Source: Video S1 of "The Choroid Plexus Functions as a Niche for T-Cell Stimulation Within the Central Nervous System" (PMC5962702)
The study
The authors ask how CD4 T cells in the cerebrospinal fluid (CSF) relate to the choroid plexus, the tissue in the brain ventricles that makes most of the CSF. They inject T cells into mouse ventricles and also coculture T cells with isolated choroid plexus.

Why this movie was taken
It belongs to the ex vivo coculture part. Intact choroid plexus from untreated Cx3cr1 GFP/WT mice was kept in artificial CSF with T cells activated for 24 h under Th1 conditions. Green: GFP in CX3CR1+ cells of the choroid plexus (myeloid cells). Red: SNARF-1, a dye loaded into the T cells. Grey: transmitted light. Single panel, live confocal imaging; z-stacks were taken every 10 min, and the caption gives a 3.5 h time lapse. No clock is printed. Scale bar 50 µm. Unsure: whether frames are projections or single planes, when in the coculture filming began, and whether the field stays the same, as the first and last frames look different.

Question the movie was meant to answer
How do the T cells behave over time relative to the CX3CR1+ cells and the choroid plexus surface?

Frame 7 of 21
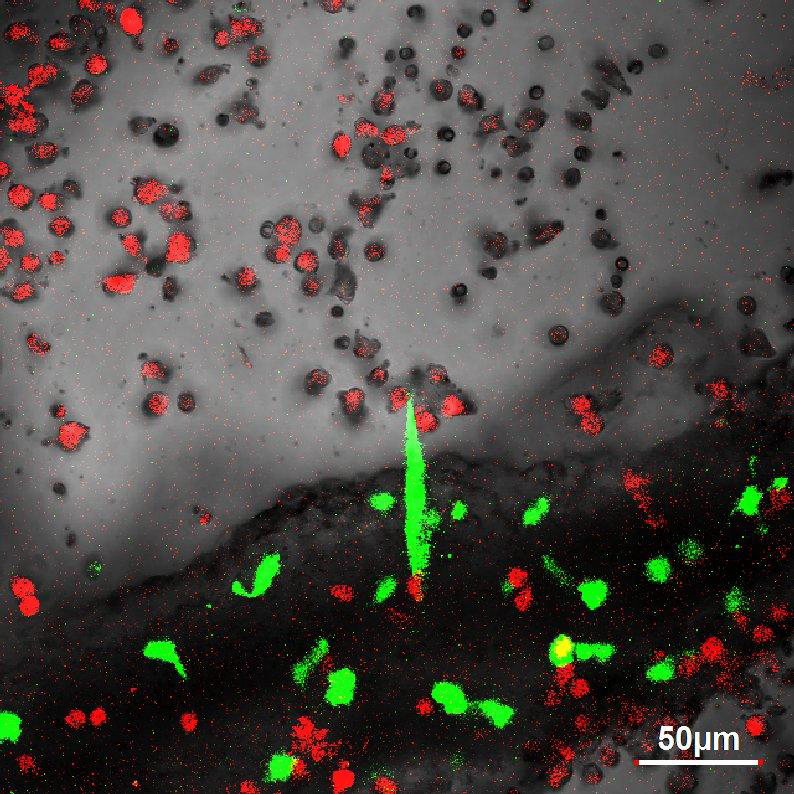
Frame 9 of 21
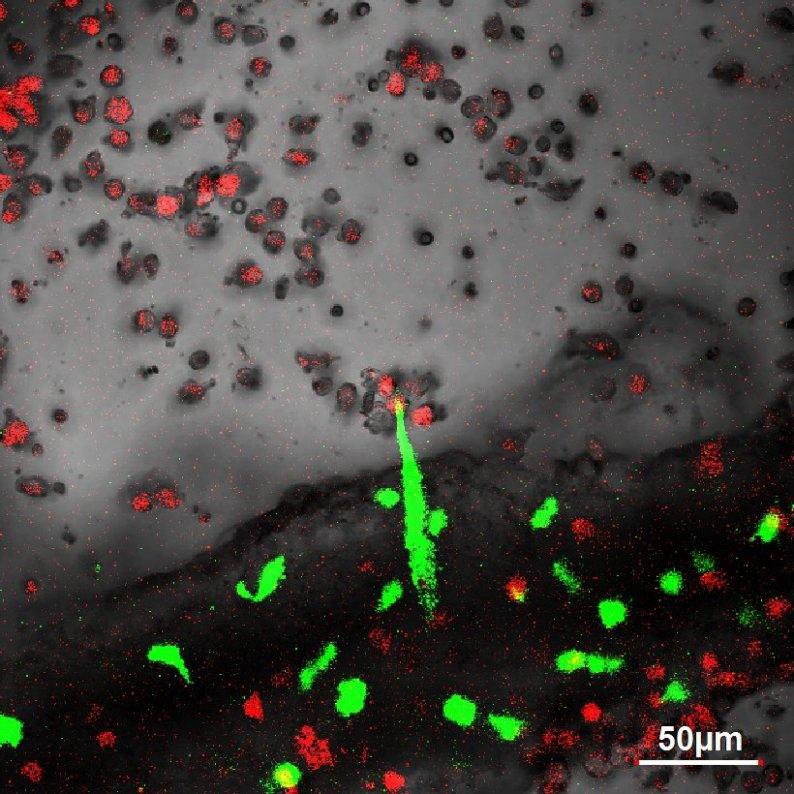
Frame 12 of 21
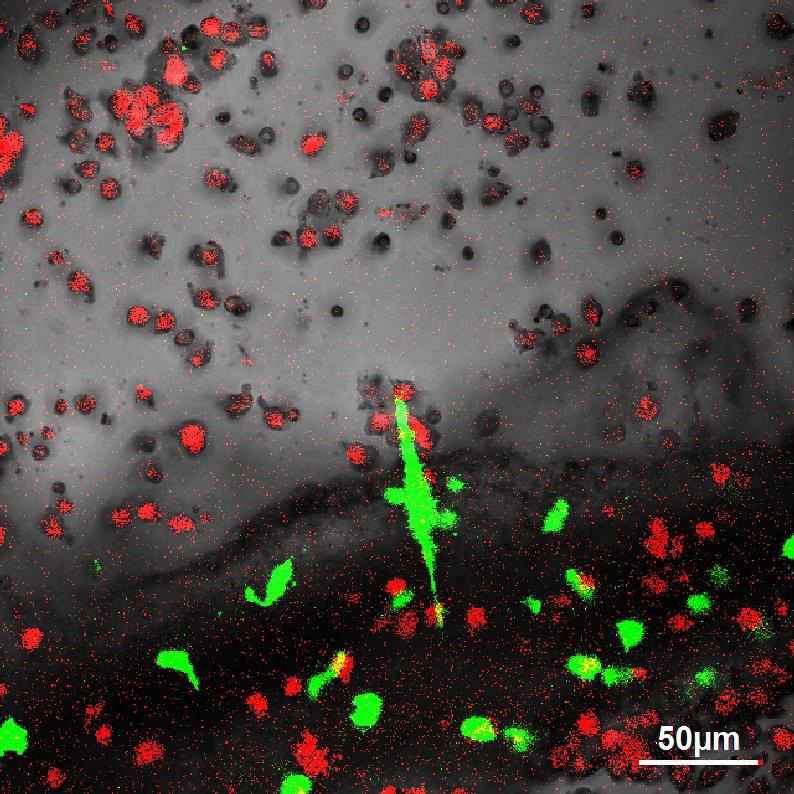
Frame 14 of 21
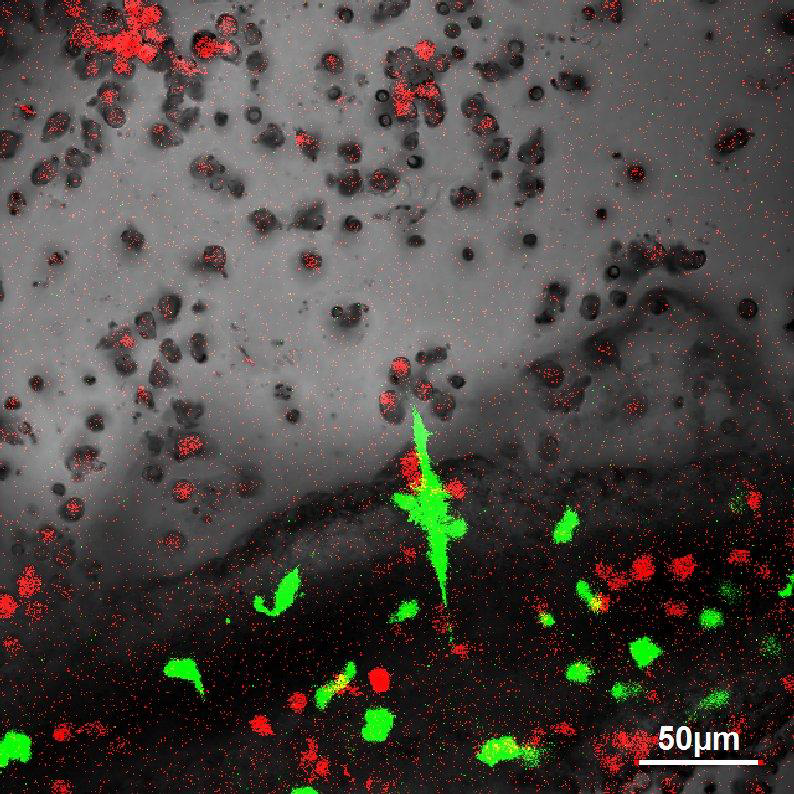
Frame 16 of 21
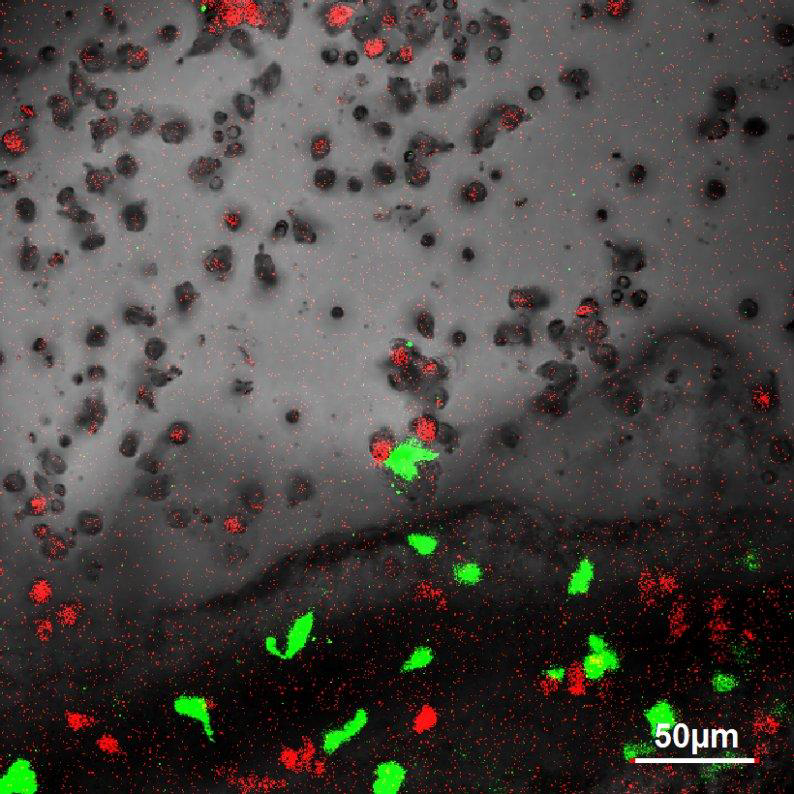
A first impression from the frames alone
T cells gather at a fixed site, the former footprint of the large myeloid body, and stay when the body withdraws. Seen: the T cell knot occupies nearly the same place relative to the dish from frame 7 to about frame 18, and this overlaps where the broad fan lay in frames 1-2. The tip narrows, slips and finally withdraws, but T cells remain there. Only in frames 19-21 does the cluster close down onto the freed body. Inference: T cells may be held by something the fan left behind (retraction fibres, membrane remnants, deposited matrix, bound chemokine or integrin ligand) as well as by the cell itself. Known: migrating and retracting cells can leave adhesive fibres and membrane on their substrate. Alternatives: T cell-T cell adhesion, chance, or a dish defect that anchors both the myeloid cell and the T cells. Individual T cells cannot be tracked at 10 min.

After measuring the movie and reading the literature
T cell knot briefly outlasts a retracting macrophage
In one film of cultured choroid plexus, a knot of T cells at the tip of one large myeloid cell stayed in place for four frames (about 40 minutes) after the cell shortened, but T cell clumps elsewhere in the dish last about as long without such a cell, so nothing left on the dish is needed to explain it.

What could not be tested comes first. There is one myeloid body, one retraction and one movie, no membrane dye and no adhesion block, and T cells cannot be followed at 10-minute intervals. The cause of the knot is therefore inferred.

The cell spreads a broad fan in frames 1-2, becomes a thin spike by frame 3, and stays nearly still at its outer end while the frond pulls away. Between frames 15 and 16 it shortens to a compact body.

The T cell knot is real. On a steady dish, cover at the old fan site is ordinary in frames 2-6 and about 0.6 or more in most frames from 7 to 19, with dips in frames 10 and 12. It exceeds every same-frame comparison disc over frames 7-18 and nearby fluid.

Site and cell separate only in 4 of 21 frames. In frames 16-19 the tip is 14-20 µm from its earlier place, while the knot centre stays within 7 µm. In frame 20 the site is empty and T cells surround the body.

A footprint is not required. Seven other places hold T cell clumps for 4-6 frames with no large myeloid body within 30 µm, and these also empty in a single step. The site's run is 7 frames, so it is only slightly longer. In frames 16-19 the knot remains within 0.7-3.5 µm of the body at its nearest point. The simplest account is that a clump formed at the tip, lasted as clumps here do, and then closed onto the cell. Activated T cells are known to stick to one another.

Some measurements go against me. Most of the knot in frames 16-19 lies more than 10 µm from the body, so direct contact cannot hold every T cell. Before the knot formed, the larger fan outline was not favoured, but the narrow frame-2 outline was favoured in 2 of 4 frames. A sideways link between knot and tip weakened on automatic re-measurement, so I dropped it. Dim fibres could be hidden by the display. Retraction-fibre vesicles from stromal cells can attract and hold blood-forming cells, and monocytes release cytokines from such vesicles.

The paper shows this body in Fig. S7d up to what matches frame 16, as contact between T cells and CX3CR1+ cells, without discussing site or retraction in the passages read. What is left as new is a single brief lag.

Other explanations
1. Chance T cell clump beside the body. For: 7 such clumps elsewhere with similar lifetimes and drops. Against: the site is denser than every same-frame disc in frames 7-18 and than nearby fluid. Probability 0.18.
2. Adhesive remnants left by the fan or tip. For: spikes and a T-shaped tip in frames 2-3; the knot stays 14-20 µm ahead of the tip for 4 frames; one GFP speck (44 px) tops the knot in frame 16; the narrow footprint is above the ring in 2 of 4 frames before the knot. Against: no green pixels at the site in frames 17-21, free GFP specks elsewhere, no preference for the larger footprint, site empty at frame 20. The display threshold hides dim GFP, and emptying alone is weak evidence because other clumps also empty fast. Probability 0.16.
3. Dish defect anchoring both cell types. For: the tip hardly moves in frames 4-14. Against: ordinary cover before frame 7 and none at frame 20. Probability 0.05.
4. Drift, focus, bleaching. Against: stable dots, flat far field, dark unlabelled-looking cells counted too. Probability 0.03.

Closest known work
Nearest for the event: PMC5962702 (source, opened): same event, shown as prolonged contact; does not separate site from cell.
Nearest for the explanation: PMC6143661 (opened in passages): LFA-1/ICAM-1-dependent homotypic aggregates of activated CD8 T cells, in tumours and in vitro. Same kind of clump; differs in T cell type and has no retracting myeloid cell.
Nearest for the first reader's mechanism: PMC9926842 (opened in passages): stromal-cell migrasomes on retraction fibres carry SDF-1, attract CD34+ and leukaemic cells and retain them through CD166. PMC11977381 (opened in passages): a commentary on monocytes leaving migrasomes that release TNF and IL-6, and citing monocyte migrasomes with CXCL12; no T cell knot in the passages.
Not opened: PMC4855688 (abstract; T cell-dendritic cell contacts). PMC11458255 could not be opened.
What is left as new: one instance of a T cell knot keeping its place for four frames after a choroid plexus myeloid cell shortens.

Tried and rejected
Drift: rejected. Density change or bleaching: rejected. GFP remnants: none at the site in frames 17-21, one ambiguous speck in frame 16. Knot follows tip sideways: dropped after the automatic re-test (its automatic tip in frame 13 is displaced to y=460 because the body splits, so y is unreliable there). Footprint preference: mixed, depends on which fan outline is used. In frames 16-19 the footprint at 20-30 µm from the tip is 0.76 inside versus 0.32 outside, which fits a footprint but is confounded because that zone is the knot itself. Sudden emptying as proof against a residue: weakened, other clumps also lose 0.36-0.64 in one step. The random-disc null overlaps and its windows were chosen after viewing.

